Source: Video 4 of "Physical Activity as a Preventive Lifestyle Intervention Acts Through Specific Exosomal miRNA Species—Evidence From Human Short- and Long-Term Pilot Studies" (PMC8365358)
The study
The authors enrich exosomes from human blood serum with a precipitation reagent, from young sedentary adults before and after half a year of training and from older long-term exercisers, and profile their microRNAs.

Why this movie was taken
It is part of the characterization of the vesicle preparations by nanoparticle tracking analysis on a NanoSight NS300. Aliquots were labelled with anti-CD63-FITC or anti-CD81-PE/Cy7 for 1 h, then filmed first in fluorescence mode (only labelled particles should be seen) and immediately afterwards in light scatter mode (all particles, labelled or not). The file has no descriptive caption; which antibody and mode it shows is not stated. From file order it may be the CD81 sample in light scatter mode, but this is unsure. Single greyscale panel; bright spots on black are particles in suspension, injected by syringe pump. The methods state 60-s captures; this file has 240 frames, with no printed clock or scale bar.

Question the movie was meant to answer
What particles are detectable in this mode, and what share of the vesicles carries the labelled surface marker?

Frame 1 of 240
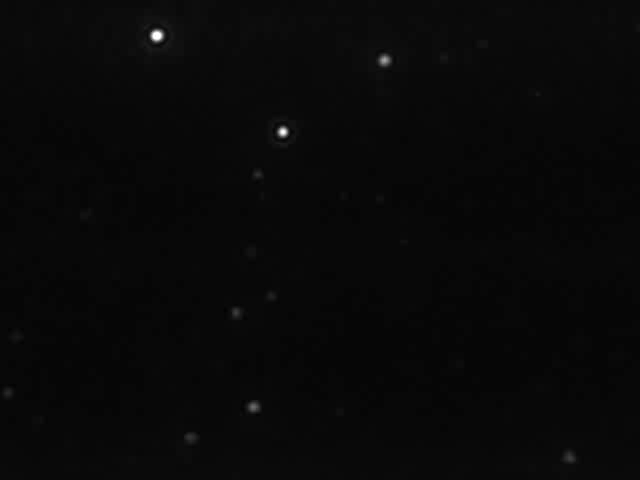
These are particles from human serum, enriched by precipitation and suspended in fluid. The ones of interest are exosomes, membrane vesicles that form inside endosomes and are released when multivesicular bodies fuse with the plasma membrane; blood cells, platelets and endothelium are known sources, and muscle may add more during exercise. Their membranes often carry the tetraspanins CD63 and CD81, though not every vesicle carries both. Precipitation also brings down lipoproteins and protein aggregates, so a particle here is not necessarily an exosome.

In free suspension, solvent collisions should jostle small particles more than large ones, on top of the drift imposed by the pump; tracking that jitter gives hydrodynamic size. Comparing the fluorescence and scatter counts then estimates the tetraspanin-positive share.

At the start the suspension is dilute and heterogeneous: roughly two dozen separate particles, two of them very bright with diffraction rings, several intermediate and many barely detectable. File order hints at scatter mode, but only weakly, because two of the paper's four supplied movies are the same recording. If it is scatter, the bright pair are probably large vesicles, aggregates or lipoproteins, because scattering rises very steeply with size; depth in the beam and focus also matter. If it is fluorescence, brightness would instead reflect bound antibody. One frame cannot identify marker-positive vesicles or show motion.

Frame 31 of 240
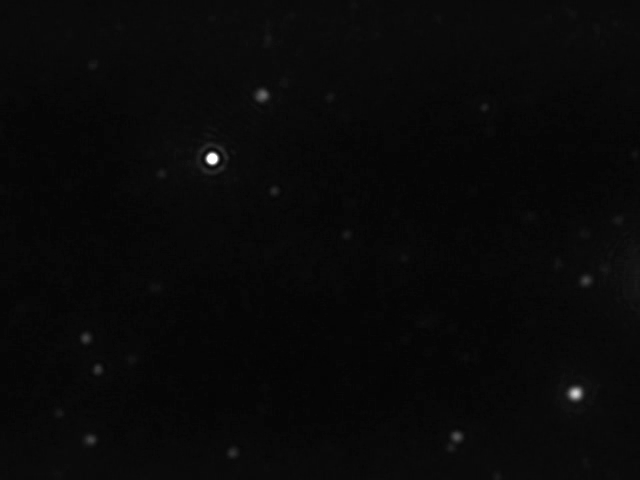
The pump is carrying the suspension past the observation zone: the persistent particles all shift in one direction, but some travel more than twice as far as others. Brownian steps alone would spread them widely over this many frames, and probably they also sit at different depths in a sheared flow, so net displacement cannot give vesicle size.

One of the two bright particles from the start dims, flares, dims and flares again, often from one frame to the next. An intermediate particle upstream of it flickers as well, less strongly. Irregular bodies tumbling in the laser would do this, since their scattering depends on orientation; repeated recovery argues against simple bleaching of antibody dye and modestly favours scatter mode. The other bright particle behaves differently: it stays saturated at first and then fades over many frames until barely detectable, which fits a slow move out of the beam's depth better than tumbling. A new bright one enters upstream and also flickers fast. A single frame's brightness is therefore a poor guide to size, and marker status remains undetermined.

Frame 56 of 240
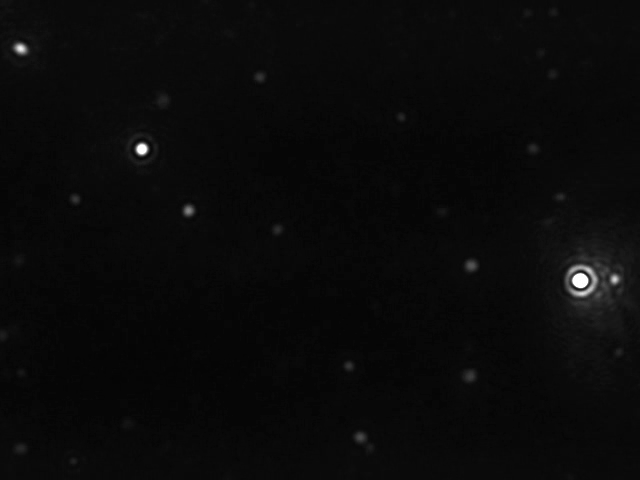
The serum-derived population looks heavily mixed, because the pump now brings in a particle that outshines all others. Its glow precedes it; once inside, it dims and then recovers, ringed and hazy. In scatter mode it would probably be an aggregate or vesicle larger than its neighbours, but scattering rises so steeply with size that brightness does not say how much larger. A companion appears beside it in the last frames, but so brief a sighting cannot show attachment, and the glare could hide faint vesicles from the count.

The older bright particle keeps flickering and recovering, supporting tumbling of an irregular body and again arguing against bleaching. The other bright particle from the start, which had faded almost from view, brightens again over many frames until it is nearly as bright as before. Its slow, smooth return fits a particle drifting out of the beam's depth and back, and bleached dye would not recover like this. The particle that had entered before fades overall despite one rebound, so visibility changes in both directions.

Two dim particles travel together, but their spacing and relative angle vary. That fits independent Brownian steps in one flow layer better than a rigid doublet, though a loose tether remains possible. CD63 or CD81 status is still unresolved.

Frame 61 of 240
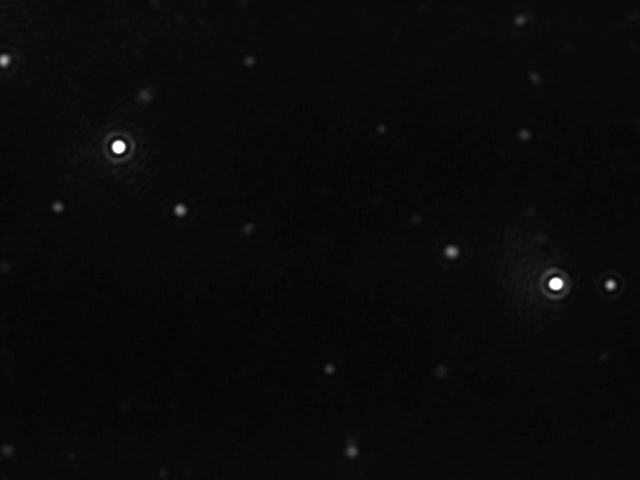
The particles now show Brownian motion separately from the pump's drift. While everything is carried downstream, several fainter particles step across the flow in opposite directions, which a uniform current cannot do. The two brightest barely shift sideways. Larger bodies should diffuse less, so this fits their being large aggregates or vesicles, but some faint ones also move little, and five frame steps are too few for sizing.

The companion is probably a separate particle that only passed close: the giant moves downstream much faster, and the gap widens by about half.

The giant loses most of its halo at once, then regains rings. While dimmer, its core looks elongated and its long axis turns between frames, as a tumbling irregular aggregate would. The older bright particle collapses in one frame, partly recovers, then flares. A fainter particle also brightens and fades, so single-frame counts would miss particles. None of this reveals tetraspanin status.

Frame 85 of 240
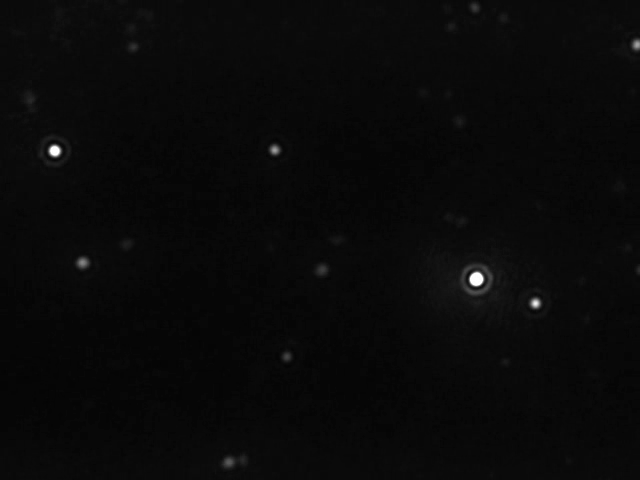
The particles are still diffusing within the pump's flow, and this longer stretch separates the two motions better. The two brightest end almost on the line they started, while several intermediate and faint particles wander sideways much further, some in opposite directions; one crosses the flow one way, then turns back, as random solvent collisions would produce. Larger bodies should diffuse less, so this supports the reading that these two are larger than the rest, though one straight path does not say by how much.

The giant and its companion now cover nearly the same distance downstream. Their gap shrinks, widens and shrinks again as their angle changes, so they are not rigidly joined; random steps can hold two free particles close for a while. A faint pair likewise separates and closes.

The older bright particle nearly vanishes, then recovers, and the giant's halo comes and goes, again fitting tumbling. One intermediate particle fades while a faint one brightens, perhaps by changing depth in the beam. Tetraspanin status remains unknown.

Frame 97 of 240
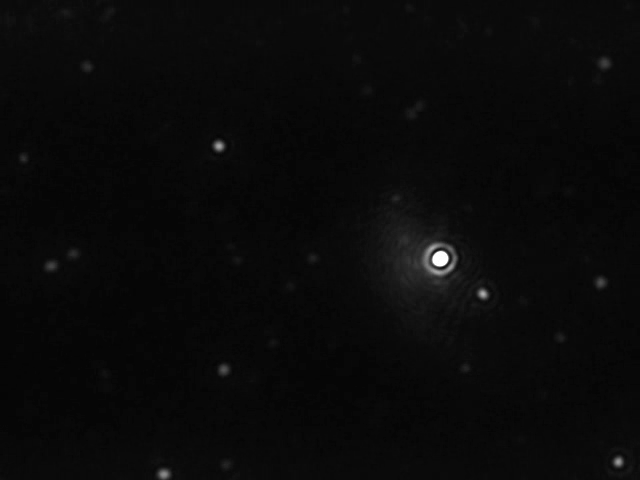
The giant is probably an irregular aggregate turning as it drifts. Its core changes from compact to stretched and almost two-lobed, then rounds up again as rings and halo strengthen. Fine fringes fill that halo, as coherent laser light scattered by a large body would produce and incoherent fluorescence would not, so scatter mode looks more likely.

I relied too much on its straight path: the giant now moves across the flow, further than several fainter particles, while others go the opposite way. The excursion is nearly three times what its own random steps would typically give over this many frames, so a local flow disturbance might add to them, although a long track will contain an unusual run somewhere. A short straight stretch is therefore weak evidence for its size. Its companion travels about half as far again downstream and closes the gap, as independent steps can.

The older bright particle flickers repeatedly and ends faint, while an intermediate one briefly brightens, then nearly disappears. New particles arrive upstream, so any count depends on when it is taken. If this is scatter mode, brightness says nothing about CD63 or CD81.

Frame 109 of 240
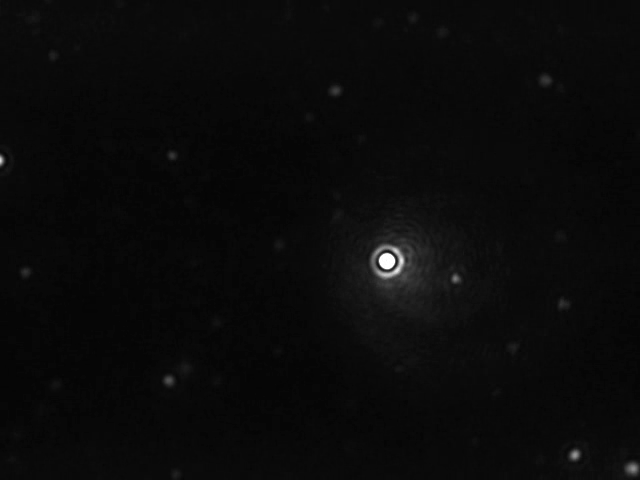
The giant's irregular body is probably still rotating, and faster than the frames can follow. Its lopsided halo is heaviest on the downstream side, nearly fades, reappears upstream for a few frames, fades again and ends broad over the upstream and lower side while the core stays compact. The heavy side jumps from one frame to the next rather than sweeping round in order. Coherent scatter from a tumbling irregular aggregate would do this once its orientation changes a lot between exposures.

The older bright particle, faint when last seen, flares at the downstream edge within one frame, dims, flares and dims again as it leaves. That again favours tumbling over bleaching.

The giant's sideways motion reverses, and it ends close to the line on which this stretch began. Ordinary Brownian wandering or slight flow disturbance therefore explains it better than persistent shape-driven drift.

Its companion now covers only about half the giant's distance, reversing the previous interval, so their changing gap probably includes random steps as well as shear. A faint, nearly touching pair upstream also comes apart, with one member brightening, which argues against firm attachment. CD63 and CD81 status remains unknown.

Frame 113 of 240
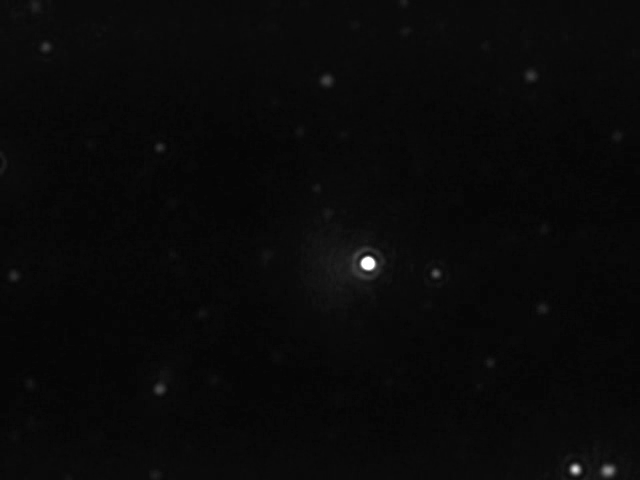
The giant is probably still tumbling, and its irregular shape now shows more directly. Its halo collapses within two frames, its core develops a bulge on one side, and faint fans of light open on opposite sides; one frame later the core is round, ringed and hazy mainly downstream. Loss and recovery this fast fit changing orientation better than dye bleaching.

Its companion now matches its downstream distance and their gap barely changes, so the earlier alternation looks mostly random. At the lower upstream edge, by contrast, one bright particle makes almost no downstream progress while its neighbour closes the gap by nearly half. It may lie in slow fluid, or its Brownian steps may be cancelling the drift.

Many upper particles step upward and some lower ones downward, though other lower ones go the opposite way. With so few particles and only four frame steps, chance grouping of independent collisions is enough to explain this without a spreading flow. Marker status remains unknown.

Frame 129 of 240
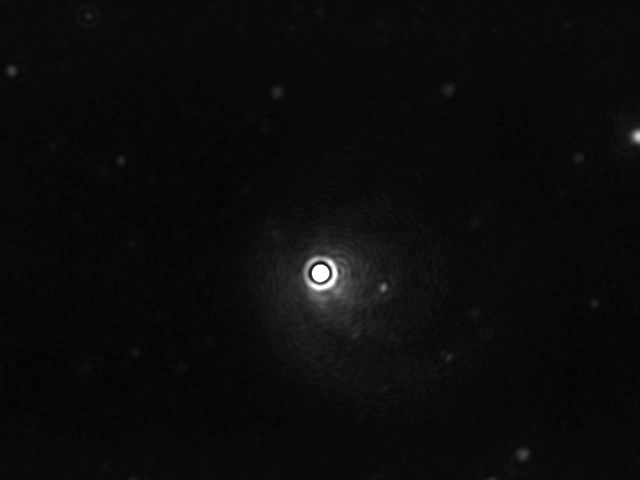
The giant is probably an aggregate with at least two scattering parts, still turning as it drifts. Its halo appears now on the upstream, now on the downstream side; twice its core splits into two overlapping lobes along the flow, and after the second time it rounds up in the next frame and soon flares with a thick ring and fringed haze. Interference could mimic two lobes, but they appeared earlier too. The haze now surrounds its companion and could hide faint vesicles from the count.

The companion briefly lags, widening the gap, then catches up and ends slightly closer, as random steps would produce.

The particle that seemed stalled near the lower upstream edge now travels about 1.7 times as far as the giant, as does its neighbour, so permanently slow fluid was the wrong explanation; it dims as it slips out through the lower margin. Most trackable upper particles drift down while some lower ones rise, the reverse of the last stretch, as independent steps would give. Another bright particle enters upstream in the last frame. Marker status remains unknown.

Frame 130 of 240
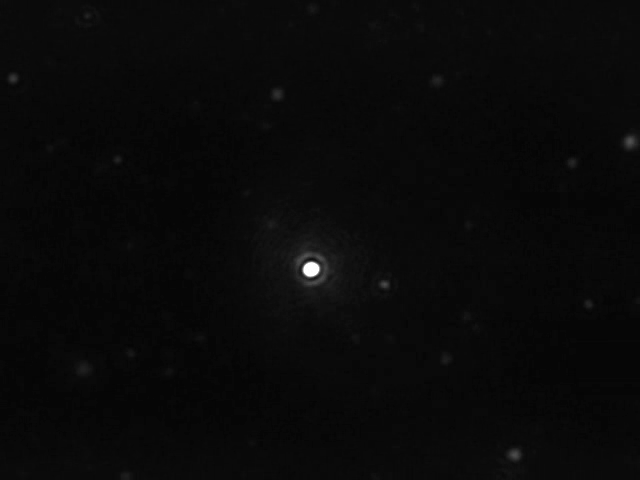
The giant has probably turned again, because its lopsided, fringed haze collapses and its ring weakens within one frame step while the core stays saturated and becomes slightly oval along the flow. Rotation of an irregular aggregate could redirect its scattered light this quickly; a shift in beam depth could contribute. With the glare reduced, a faint particle upstream of it and another on its downstream side stand out more clearly, which supports the concern that the haze lowers the count of small vesicles.

The companion makes almost no downstream progress while the giant advances, so their gap widens, by somewhere between a tenth and a fifth; the giant's saturated core blurs its true centre. One such step fits Brownian motion opposing the pump's drift, and does not show that it lies in slow fluid. Among the upper particles, one steps strongly upward and another strongly downward, as independent collisions would produce. A dim particle near the lower downstream edge brightens, probably by changing focus or beam depth. Marker status remains unknown.

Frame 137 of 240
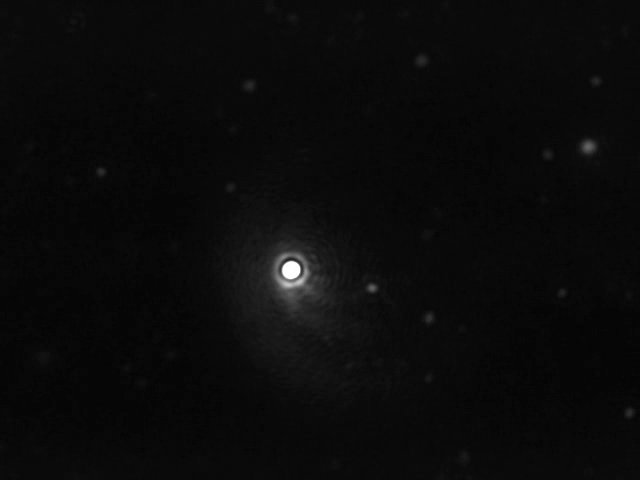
The giant is probably still turning fast enough to change its scattering within a frame or two. Its ring thickens, its core bulges and throws a fan of light toward the lower downstream side, then rounds again. Soon most of the haze and ring fade, exposing a smaller core with a pointed downstream edge, before both rebuild. The bright particle entering upstream also dims sharply and recovers in one frame, so tumbling or movement in the beam is not peculiar to the giant.

The companion's gap opens in the first step, then fluctuates without growing steadily, which fits random steps more than lasting shear.

The giant barely shifts sideways, while a fading particle upstream steps strongly downward and an upper one steps upward, consistent with faster diffusion of smaller bodies. A neighbour of the fading particle brightens, and the bright lower one dims greatly while travelling about two and a half times as far as the giant; changing beam depth could contribute. Brightness therefore remains a poor guide to size in single frames, and marker status remains unknown.

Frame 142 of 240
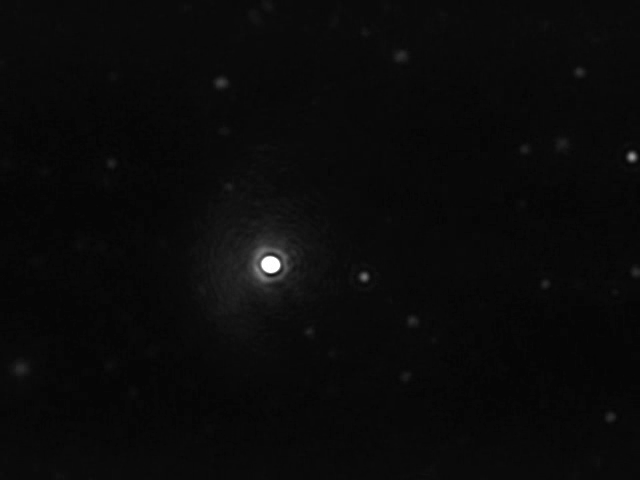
Brownian motion can outweigh the pump's drift for small particles. One faint particle near the downstream edge ends slightly upstream of where it began, and another above the giant makes almost no net progress, while most others are carried on at about the giant's pace. Random steps opposing the drift are the likely cause; local backflow is less likely because nearby particles keep going downstream.

The giant's companion covers under half its distance, and their gap widens at each step, by about a seventh overall. I set shear aside too firmly: a slower layer may contribute, although five steps could still run one way by chance.

The giant's halo nearly vanishes and rebuilds on its lower downstream side before spreading around it, again fitting tumbling. A bright upstream particle fades, recovers and fades within three steps, so dye bleaching cannot explain it. Another bright, ringed particle enters upstream. CD63 or CD81 status remains unknown.

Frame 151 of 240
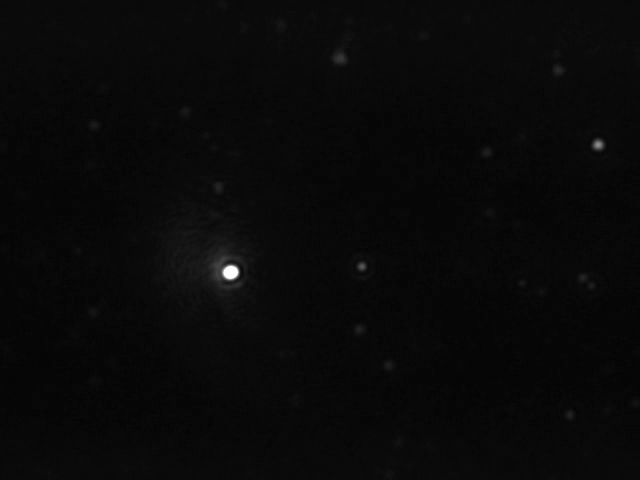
Particles that start close together are now drifting apart at quite different speeds. The giant's companion makes almost no net downstream progress while the giant advances steadily, so their gap widens by about two-fifths. After the lag in the last interval, a slower flow layer now looks more likely than chance, though Brownian steps opposing the drift could still add to it. A fainter particle below also covers under half the giant's distance.

Some particles probably move in and out of the beam's depth. One appears near the downstream side without crossing from an edge, drifts little and fades again. A hazy upstream particle flares for one frame, then almost disappears, as turning could also cause.

The giant's halo swings from its upper to its lower downstream side, collapses in one frame, then partly returns above, again fitting rotation.

Two faint upstream particles close until nearly touching, which does not establish binding. Marker status remains unknown.

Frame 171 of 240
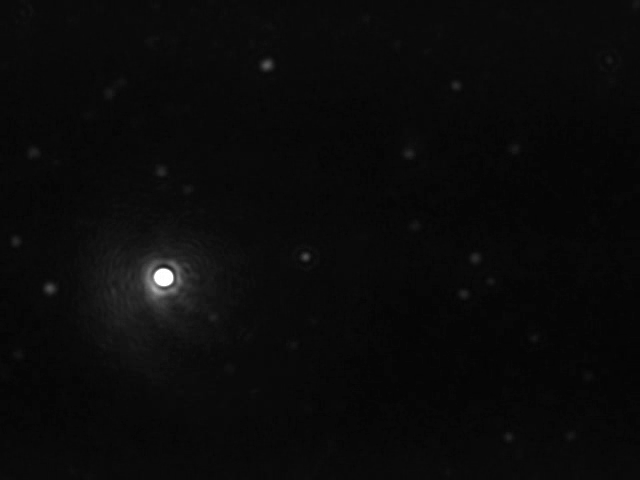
The giant's progress is less steady than I described. Partway through it almost stops while most neighbours keep moving, then resumes. Its ring and fringes strengthen during the pause, so a turning aggregate may be lighting up a different part of its body and shifting its apparent centre; a Brownian step could add to this. Earlier, for a single frame, it loses nearly all its halo and its core barely saturates, then recovers at once. The halo's heavy side keeps changing, and it ends broadly downstream.

The companion lags in one early step, then roughly keeps pace, ending with a gap under a tenth wider. Since the two first appeared together, however, the giant has pulled ahead by more than their random steps should produce, so a real difference in drift, probably from different depths, remains the better explanation. A faint, ringed particle at the upper downstream edge covers only about half the giant's distance; its defocus suggests another depth, where flow may be slower.

Above the giant, two faint particles close until nearly touching, then separate at a new angle, arguing against a rigid doublet. The bright upstream particle dims late and stays dim, while one downstream of the giant brightens, so which particles are detectable keeps changing. Marker status remains unknown.

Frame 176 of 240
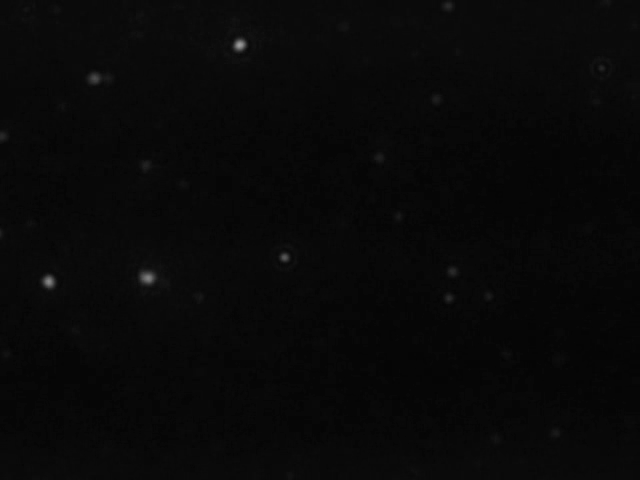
The giant has probably turned to an orientation that sends little light toward the objective. Its halo fades and partly rebuilds while the core stays saturated; the core then becomes slightly oval, and within one frame step it drops to an unsaturated spot, dimmer than its downstream neighbour. It keeps drifting, and nearby particles hold steady or brighten, so neither a laser dropout nor disintegration is needed to explain this. The spot stays fairly compact and stretched along the flow, which favours rotation over moving out of focus. The same aggregate could pass for a far smaller particle in this frame.

The downstream neighbour makes almost no progress, then brightens. It may lie in slower fluid, or Brownian steps may be cancelling the drift. Upstream, two particles close together and then part, arguing against binding. An upper pair instead stays nearly touching while its axis turns, so a loose doublet is possible there. Marker status remains unknown.

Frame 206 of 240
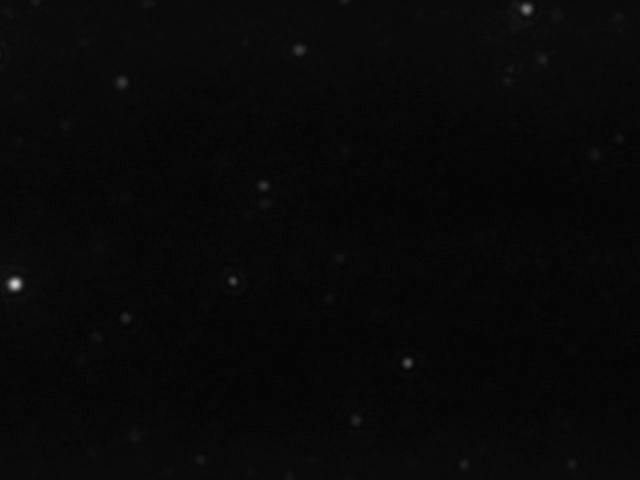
The giant has turned back into an orientation that scatters strongly, supporting rotation as the cause of its sudden dimming. It is saturated and fringed again one frame later and keeps flickering. Partway through it falls for three frames running to a small, elongated spot dimmer than before, then saturates again, while other particles hold steady. Its halo stays weaker than earlier, so it may also be leaving the best-lit depth as it nears the downstream edge without slowing. Disintegration can now be set aside.

The faint ringed particle upstream of the giant is the companion it entered with. It covers only about two-fifths of the giant's distance and at one point moves back upstream, so Brownian steps can oppose the drift; their gap grows by more than half, which rules out attachment. Another ringed particle, near the upper upstream side, covers about 70% of the giant's distance, close to the average for the whole suspension. The giant is thus the fast one, probably nearer the middle of the flow, and rings need not mark slow fluid.

Above the giant's path, two separate particles converge until nearly touching, which does not show binding. The upper pair's dim partner becomes too faint to follow, leaving the loose doublet unconfirmed. A barely visible lower particle brightens while an upper one dims, probably through changes in depth or orientation. Marker status remains unknown.

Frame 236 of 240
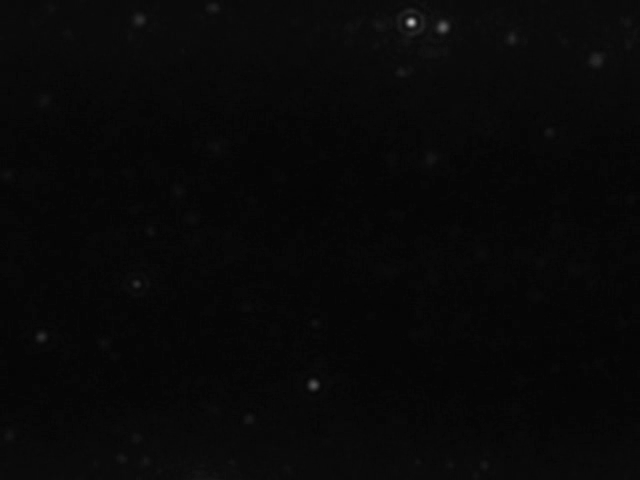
The giant aggregate has drifted out downstream, but its flicker was not unique. A ringed particle near the upper upstream side is barely visible at first, brightens within a few frames, flares strongly and keeps flickering to the end. Turning of an irregular body, movement in beam depth, or both could explain this, and the recovery again argues against bleaching. While the pump carries it downstream, it also moves across the flow toward a bright neighbour. Their gap shrinks to about a third, then opens by nearly half again as their axis swings round, so they pass close without joining.

The nearly touching pair above the giant's former path swings round and opens to almost three times its starting gap, as independent Brownian steps would produce, so it was not a firm doublet. Both members fade.

The giant's former companion, still ringed and dimming, now covers about as much distance as this ringed particle and several unringed ones, so its earlier lag was at least partly random. A very bright body also grazes the lower margin for about ten frames, then leaves only haze there. Marker status remains unknown.

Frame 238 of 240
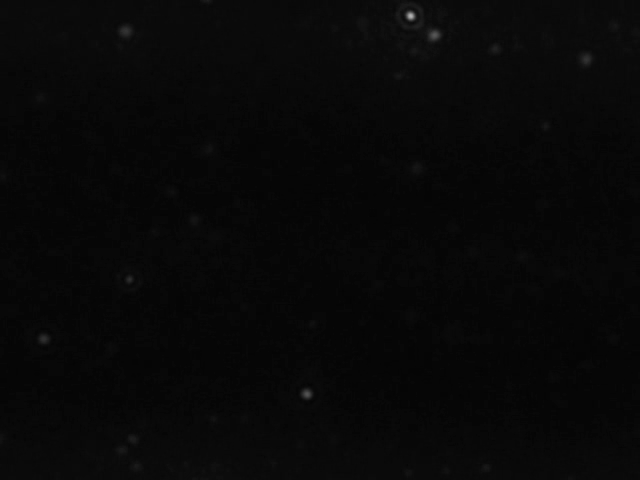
The particles show how far Brownian steps can scatter individuals around the pump's drift in only two frame steps. Most still move downstream, but a moderately bright one near the lower downstream edge ends slightly upstream of its start, and the ringed particle at the top makes almost no net progress. Both are clearly visible, so stalling or backward steps are not limited to the faintest particles.

The ringed particle also moves upward while its bright neighbour moves down and downstream. Their axis turns by about 30 degrees at a nearly constant gap, which could suggest a tether, but their earlier approach and two independent steps explain it well enough.

A small particle near the lower margin nearly vanishes in one frame while another faint one becomes visible just downstream. This is probably an exchange of visibility through depth or orientation rather than one particle jumping, and automated tracking could confuse the two. Marker status remains unknown.

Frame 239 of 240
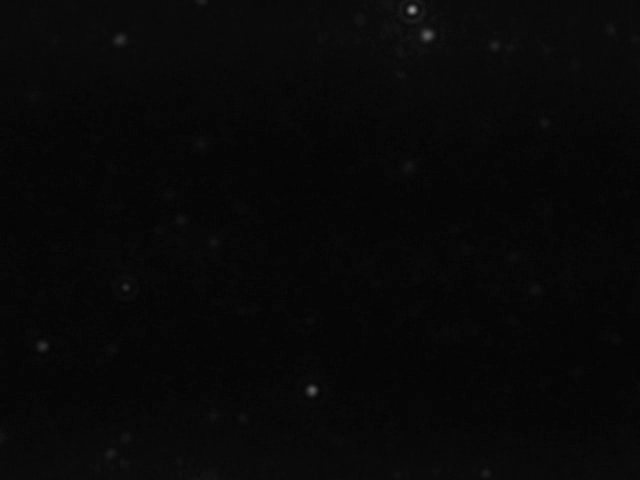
Random collisions still outweigh the pump's drift for some particles in this single step. The fairly bright particle below the centre steps slightly upstream while many others move downstream. Its lower neighbours differ too: one travels clearly downstream while a fainter one makes almost no progress.

The ringed particle at the top rises again without downstream progress as its bright neighbour drifts on, turning their axis roughly another 20 degrees in the same direction with almost no change in gap. A loose tether could do this, but the pair had already closed and reopened over the preceding frames, so two free particles that happen to keep their distance for one more step remain the simpler explanation.

A moderately bright particle near the upper upstream side fades to a faint remnant a little downstream, while faint ones below the middle brighten. Opposite changes within one frame fit individual turning or movement in beam depth, not a laser change or steady bleaching. A single-frame count would therefore miss particles, and brightness still cannot reveal marker status.

